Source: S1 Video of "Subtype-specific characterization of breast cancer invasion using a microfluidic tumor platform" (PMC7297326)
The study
The authors build a duct-like channel ("IDC-on-chip") through a type I collagen gel inside a PDMS microchannel (900 µm wide and high, 10 mm long), seed human breast cancer cells on the wall of the lumen, and compare how three cell lines (MCF-7, MDA-MB-231, SUM-159PT) behave towards the surrounding collagen.

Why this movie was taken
It is the time-lapse record of one of these lines, SUM-159PT, a triple-negative breast cancer line. It is a single grey-scale transmitted-light view (apparently brightfield) with no fluorescent marker. The duct runs horizontally across the frame, with collagen matrix above and below it. The printed clock runs from 00:00 to 23:20 over 71 frames, which is read here as hours:minutes, about 20 min per frame; the unit is not printed. There is no scale bar, and the culture day at which filming began is not stated.

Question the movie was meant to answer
What do the cells at the duct boundary do relative to the surrounding collagen over about a day, and, if they move, do they do so singly or together?

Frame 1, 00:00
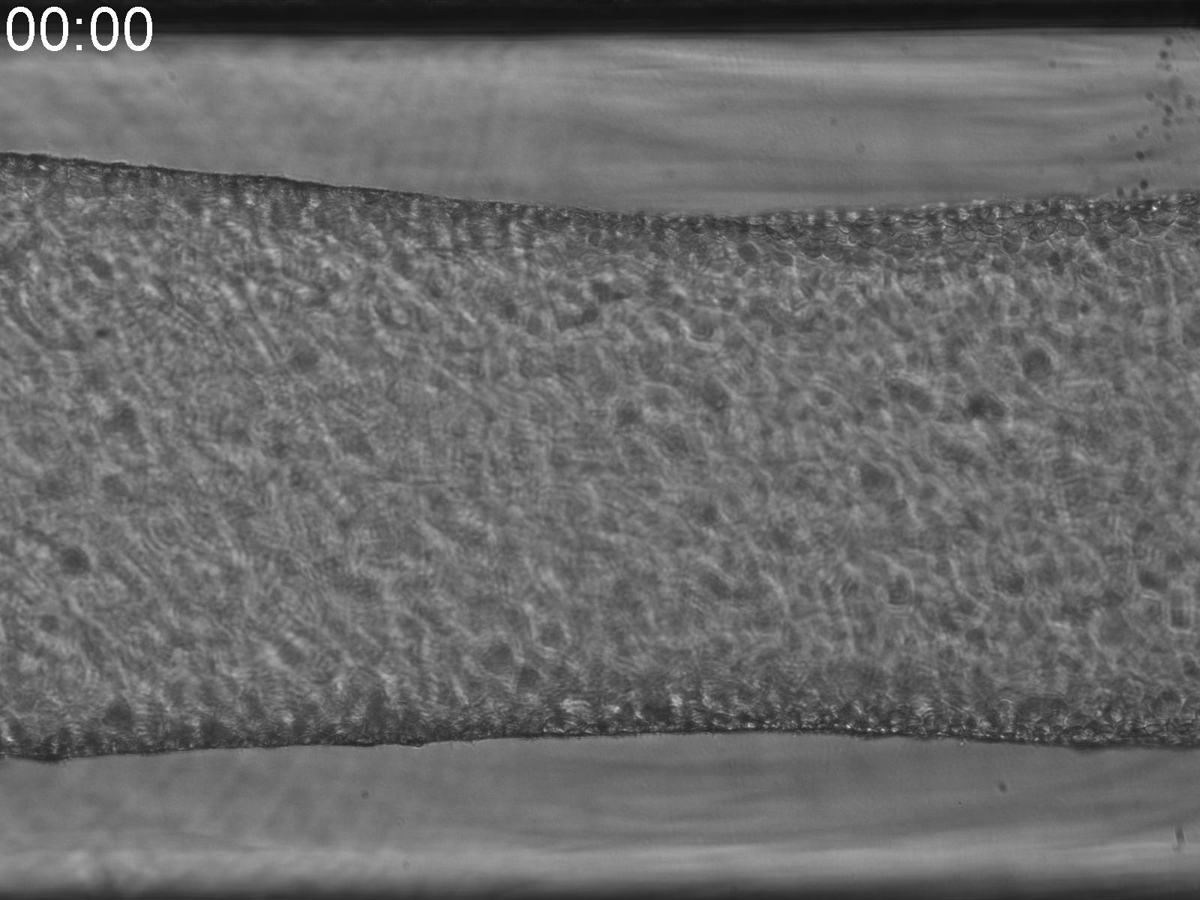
The system is a model duct: SUM-159PT cancer cells line a tunnel through type I collagen, with the gel standing in for breast stroma. As described, the model includes no myoepithelial layer, so the cancer cells probably meet the collagen directly. In other work, these triple-negative cells are mesenchymal-like, with weak E-cadherin junctions. Such cells grip collagen through integrins, pull on it with actomyosin, and can open a path with membrane-bound proteases such as MT1-MMP. The experiment asks whether cells at the wall stay put, leave singly, or advance as connected groups.

At the start, the lining is crowded and apparently continuous. Cells cover the duct face so densely that few outlines can be separated, and the wall looks darkest at both margins, where the curved layer is seen edge-on. Scattered round, dark cells may be dividing, dying or loosely attached; without a marker I cannot tell which.

Both borders with the collagen are sharp and nearly smooth, with no clear strands or protrusions crossing them, so invasion has not visibly begun. A few small dark bodies lie in the gel beyond one margin, but they could be debris or stray cells. The duct's gentle narrowing could come from casting or from earlier cell traction.

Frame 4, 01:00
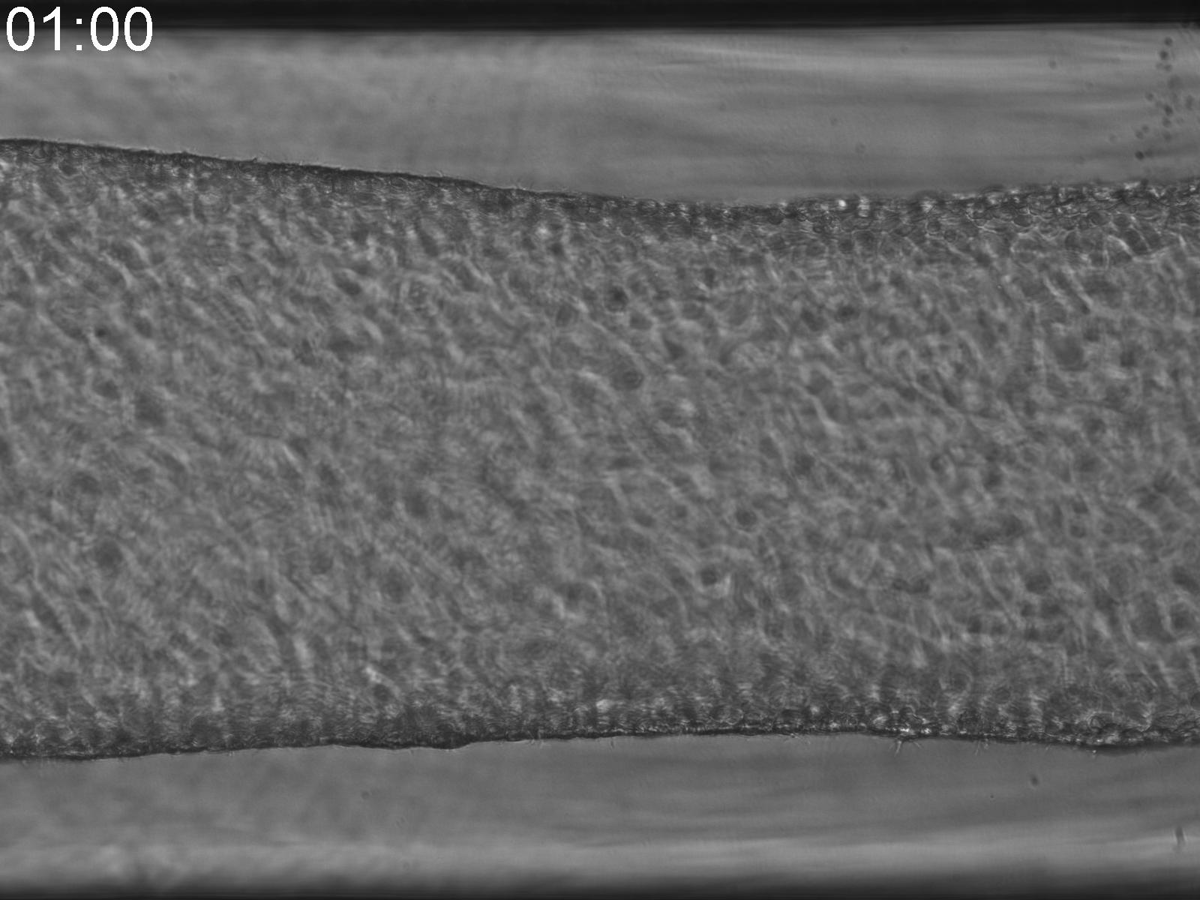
The lining cells are beginning to probe the collagen, and the duct widens slightly. By 01:00 a few short, hair-thin projections cross the previously smooth border, clearest along the lower margin and finer along the upper one. They are probably actin-based protrusions, gripping fibres through integrins; whether they also degrade matrix cannot be judged here. No cell body has visibly left the wall, so this is not yet single-cell or collective invasion.

Relative to the channel edges, both walls move outward by about 4-9 µm, so the duct widens by 2-3%, about half of it in the first 20 minutes. Because long stretches of both walls shift together, I favour bulk gel deformation, from cell traction or lumen pressure, over many cells invading at once; settling or a focus change on the curved walls could contribute.

The whole sample also slides about 33 µm along the duct, which accounts for most of the apparent movement of dark, rounded cells. The lining as a whole shows no clear flow of its own. Its cells appear slightly more elongated and diagonally aligned, which suggests local spreading, though softer focus may exaggerate it.

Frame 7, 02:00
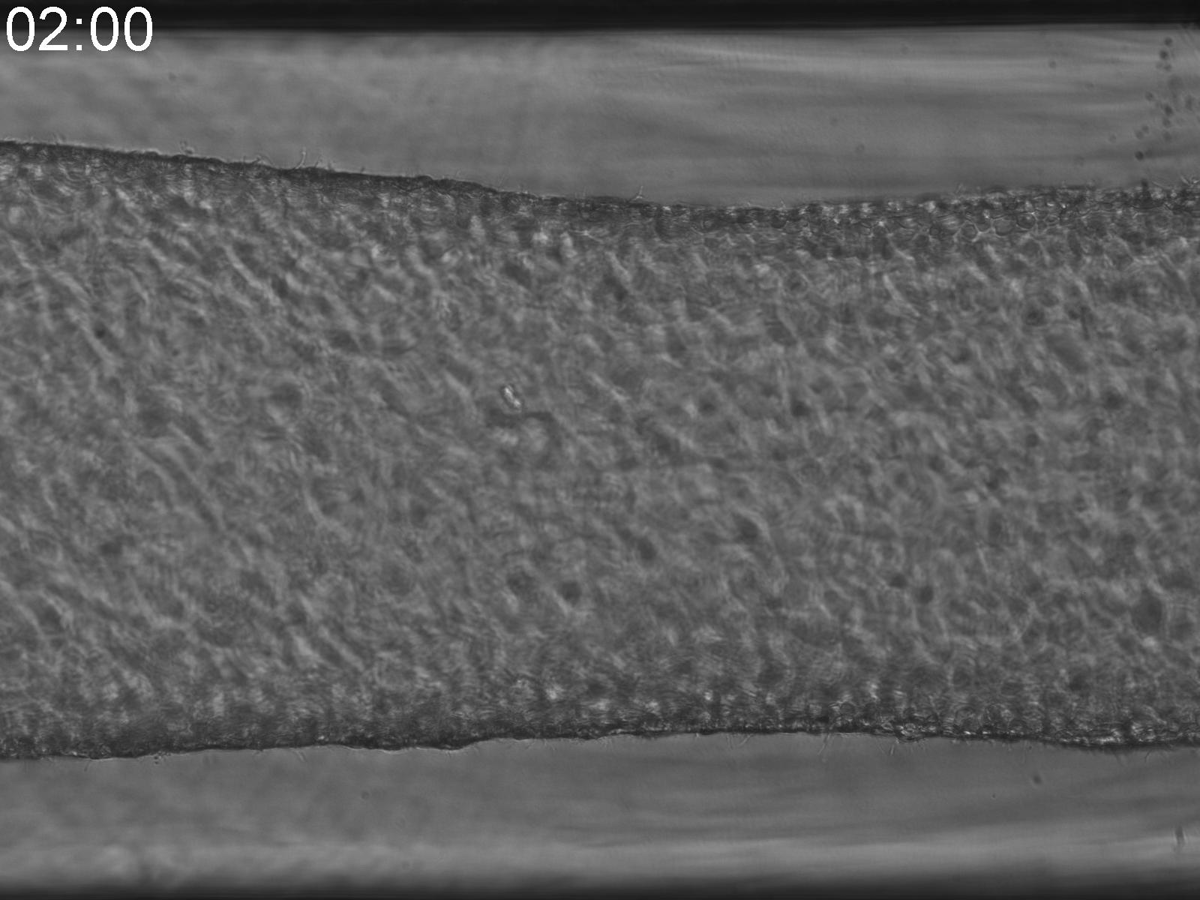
The lining cells are extending more protrusions into the collagen, and the upper wall has joined in. Fine, sometimes forked spikes, roughly 10-20 µm long, now stand out along its sloping stretch and near the duct's narrowest part. They became obvious by 01:40, and more were visible by 02:00. Along the lower wall, individual spikes change shape or shorten between frames while others appear nearby. This turnover suggests exploration: actin pushes a tip out, and it probably persists only where integrins hold a fibre. Tips arise at separate points and no cell body has clearly followed, so the cells are still probing rather than invading.

Neither wall has continued outward, so the early widening looks more like brief settling or refocusing than sustained traction or pressure on the gel.

Within the lining, the diagonal alignment persists while individual dark cells change position, supporting real movement within a still-crowded layer. Overlapping cells prevent me from telling whether neighbours move together.

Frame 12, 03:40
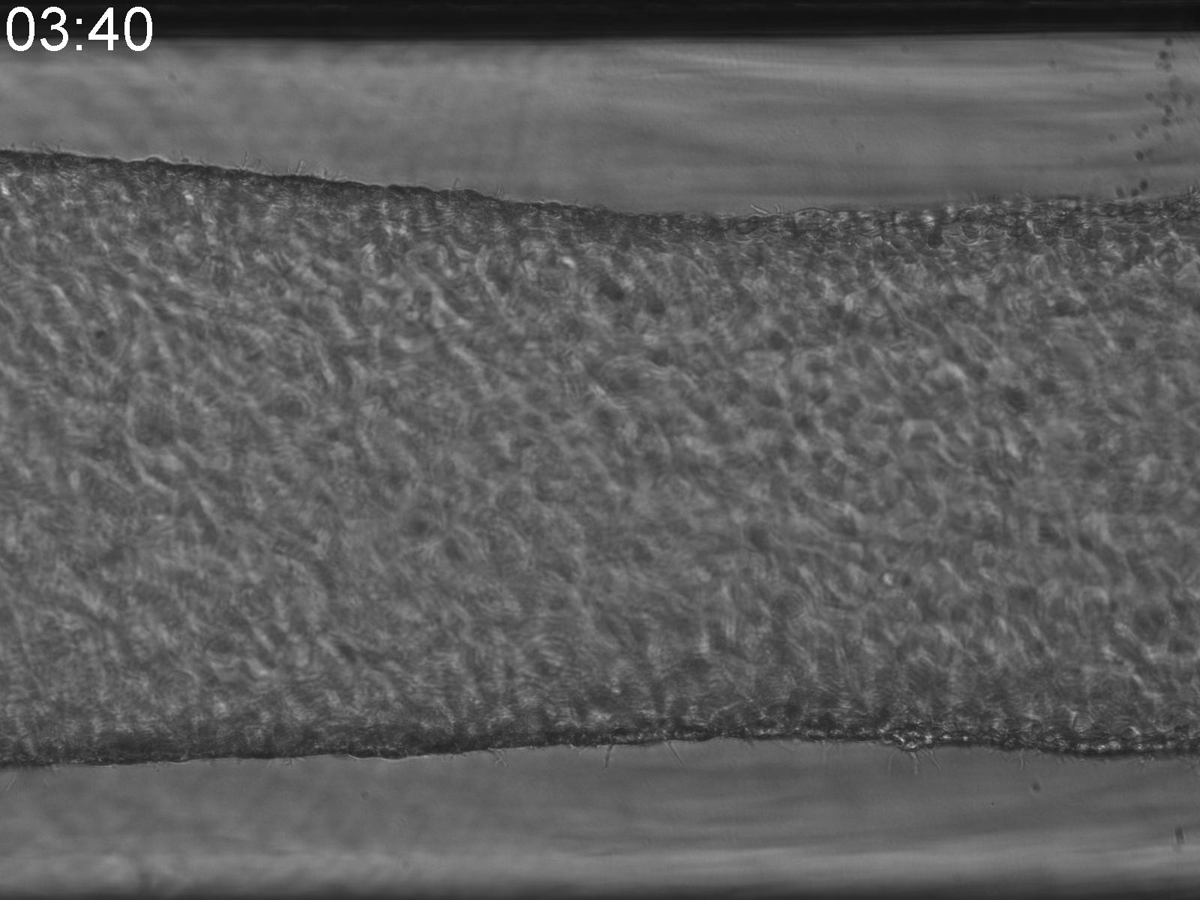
The lining cells keep testing the collagen with more and longer protrusions, and one small group now bulges into it. By 03:40 the lower wall bears several separate spikes, the longest roughly 25-30 µm, and fine spikes remain along the upper wall. The longer ones probably reflect actin-driven tips held by integrin adhesions to fibres; no fibre displacement is visible to show pulling.

On the lower wall, past the narrowest part, a cluster of bright, rounded cells that already bore spikes at 02:00 swells past the border from about 02:40. By 03:40 it stands about 10 µm into the gel, with three spikes ahead of it. Here cell bodies, not only their protrusions, press on the collagen. It could be the start of a connected group moving in, but rounding for division or loosening from the layer are equally possible, and the cluster has not separated from the wall.

Elsewhere neither wall advances: the walls, channel edge and two small bodies in the lower gel shift the same way by similar amounts, mainly stage drift. Inside the lining, elongated cells keep rearranging while a few dark bodies hold nearly the same place for 100 minutes, so movement is uneven and not a coordinated flow.

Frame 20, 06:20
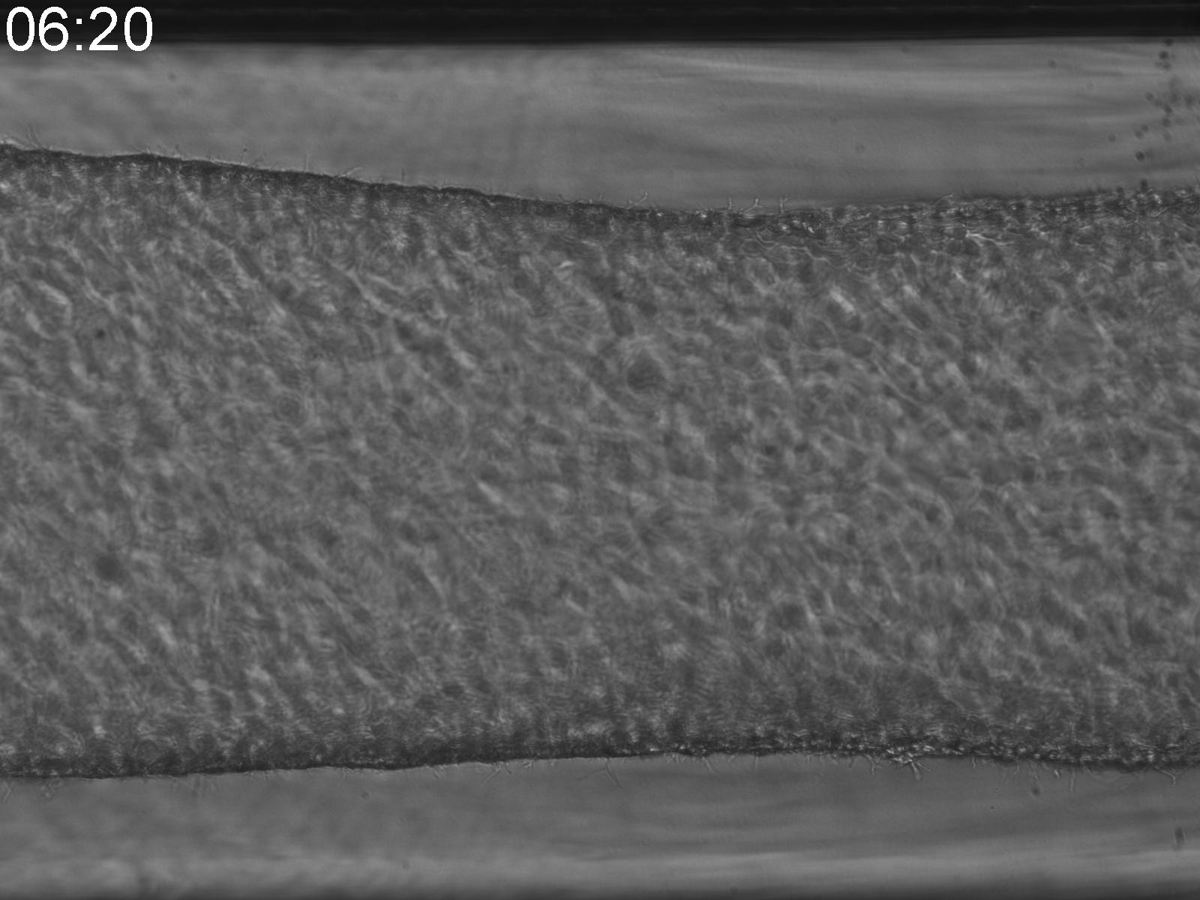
The lining is now pressing outward as a whole, while its cells still probe the collagen without clearly leaving the wall. Between 03:40 and 06:20 the duct gradually widens by roughly 3-4%, about 20 µm, shared between the two walls. Stage drift alone cannot widen it, and two small bodies in the lower gel keep their distance from the channel edge while the wall comes about 10 µm nearer. If they lie in the gel, the collagen between is being compressed or lost. Both borders keep their general contours, which favours bulk gel displacement or broad matrix loss over local invasion. Lumen pressure, crowding from cell growth and protease activity are all possible, and a focus change may add a little. My earlier dismissal of the first widening as brief settling is now less secure.

Along both walls, fine spikes keep changing, some of them branched. The bright cell group on the lower wall keeps its place and still bulges into the gel; one of its spikes thickens and reaches nearly 30 µm by 05:40, then shortens. The group looks anchored, but it has not become an invading strand. Lining cells continue to rearrange within a persistent diagonal alignment.

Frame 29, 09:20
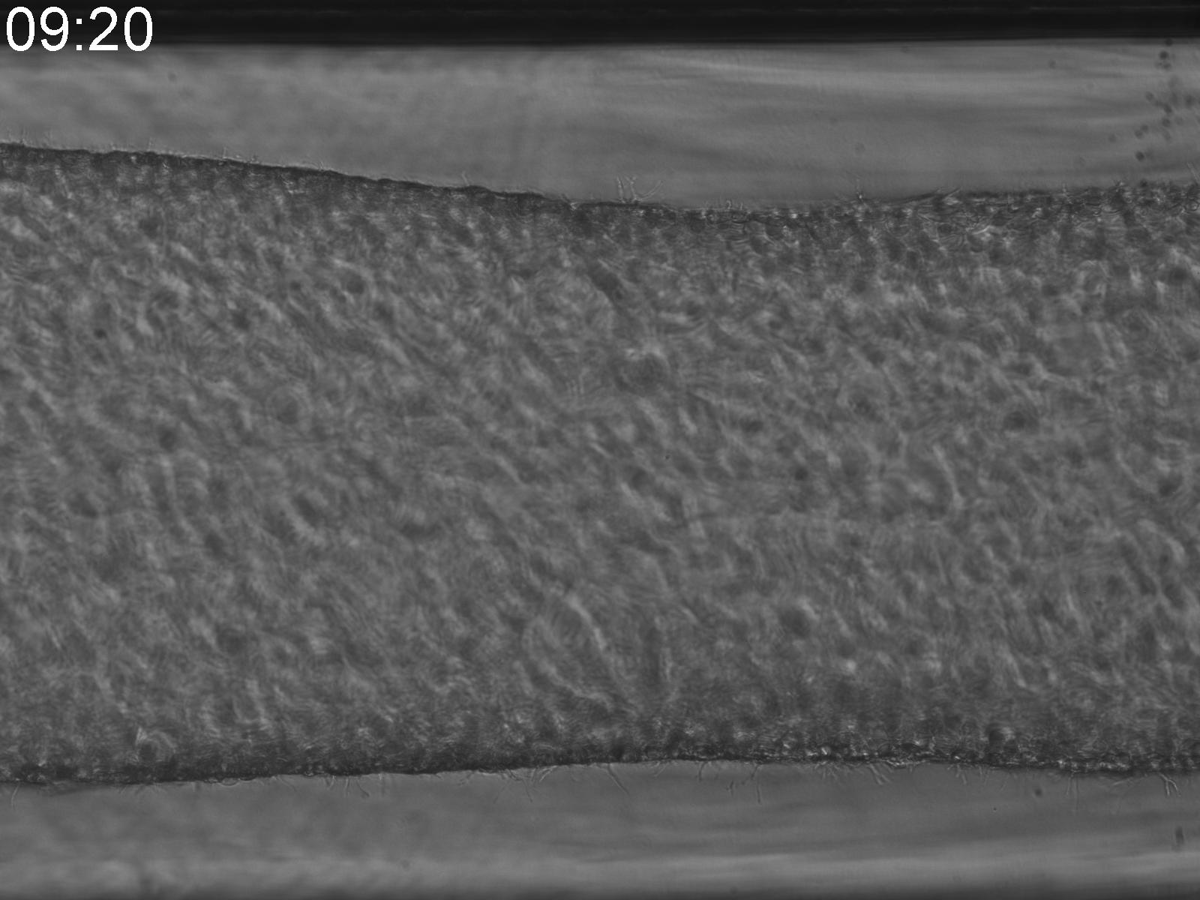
The lining is still displacing the collagen outward, but more slowly, and its cells keep probing without a clear exit. The duct widens by nearly another 2%, roughly 11 µm in three hours, about half the earlier pace and shared by both walls. The small bodies in the lower gel again stay put while the wall approaches, which supports compression or loss of the gel between them. Because the contours stay smooth, pressure or crowding still fits better than invasion at discrete sites, although broad proteolysis remains possible.

Some protrusions are now longer. A branched cluster at the upper wall's narrowing reaches about 25 µm, and the longest lower-wall spikes about 35-40 µm, probably as actin-driven tips gain hold on fibres, yet no cell body visibly follows.

The bright group on the lower wall flattens against the border between about 06:20 and 07:40, although a thick spike beside it persists. It holds its position while the wall around it moves outward to meet it, so the bulge is absorbed into the general border rather than becoming an invading strand. Its cells may have spread back into the layer. Elsewhere the lining cells keep rearranging, with their diagonal alignment retained.

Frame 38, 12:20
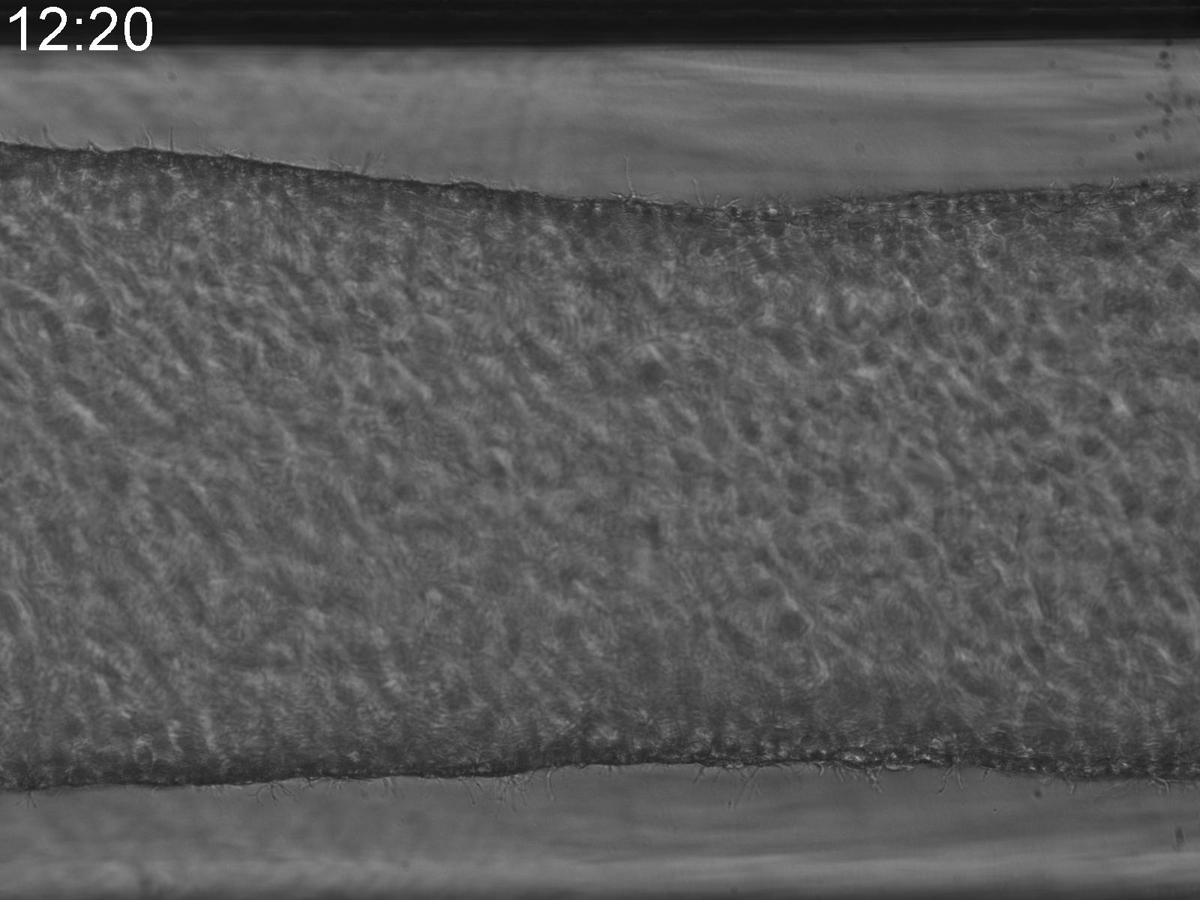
The lining cells are now probing the collagen along more of the duct and reaching deeper, while the whole wall keeps easing outward. Upright spikes now stand along the wider part of the upper wall, where few were distinct at 09:20. At its narrowing, the branched cluster gives way to a single longer thread, roughly 40 µm. On the lower wall, just toward the wider part from the narrowing, scattered spikes gather between about 10:20 and 12:20 into a dense branched tuft 30-40 µm deep. Actin-driven tips probably grow this far when integrins hold fibres; no cell body visibly follows, so this is still not invasion.

The duct widens by a further 1-1.5%, about 6-8 µm, shared by both walls, while the bodies in the lower gel stay put. Beneath the tuft the lower border develops a shallow step, 3-5 µm high, leading toward the narrowest part. Local traction, crowding or matrix loss could begin such a bulge, but it is too shallow to call collective advance.

Diagonally aligned cells keep rearranging around one dark speck that keeps the same place in the image even though the sample has drifted, so it probably lies in the optics and says nothing about cell movement.

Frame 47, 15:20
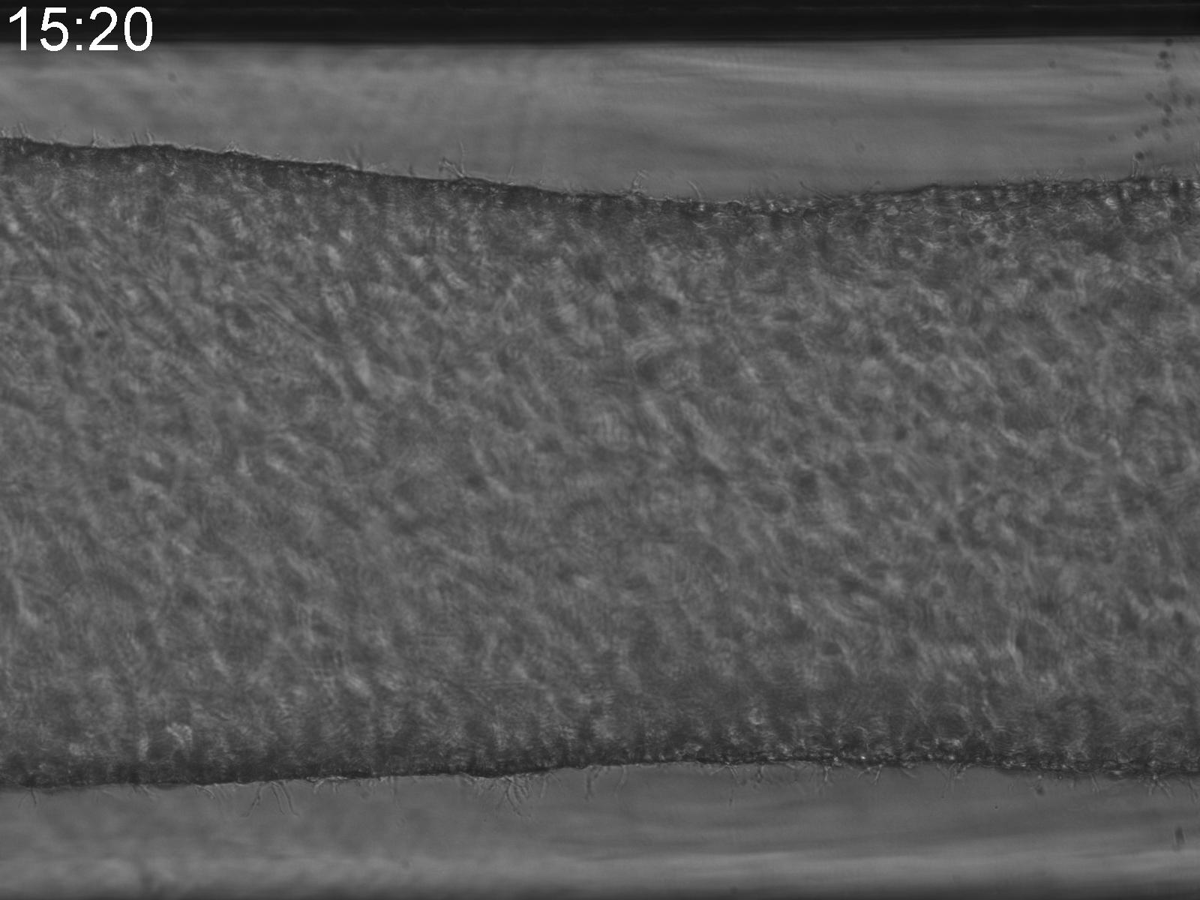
The lining cells keep sending protrusions into the collagen and withdrawing them, but one site on the lower wall holds on. The dense tuft just toward the wider part, already present at 12:20, stays in place and becomes fuller, reaching about 40 µm. Elsewhere turnover continues. The thread at the upper wall's narrowing is gone by 15:20, leaving a shorter branched tuft, while a new forked protrusion of 35-40 µm stands on the wider stretch beside it. Around the duct's narrowest part, lower-wall spikes come and go with no overall loss. Tips probably retract when integrin grip or actomyosin support fails, and the tuft may persist because several adhesions share the load. No cell body visibly follows, so long spikes do not by themselves mark future entry.

After allowing for stage drift, the duct widens by no more than about 0.5%, so the outward movement has nearly stopped. The shallow step on the lower border beneath the tuft has not grown clearly, so it is weak evidence for local collective advance.

Inside the lining, several rounded dark cells lose definition while diagonally elongated neighbours persist. Respreading or movement would explain this, but so would a focus change.

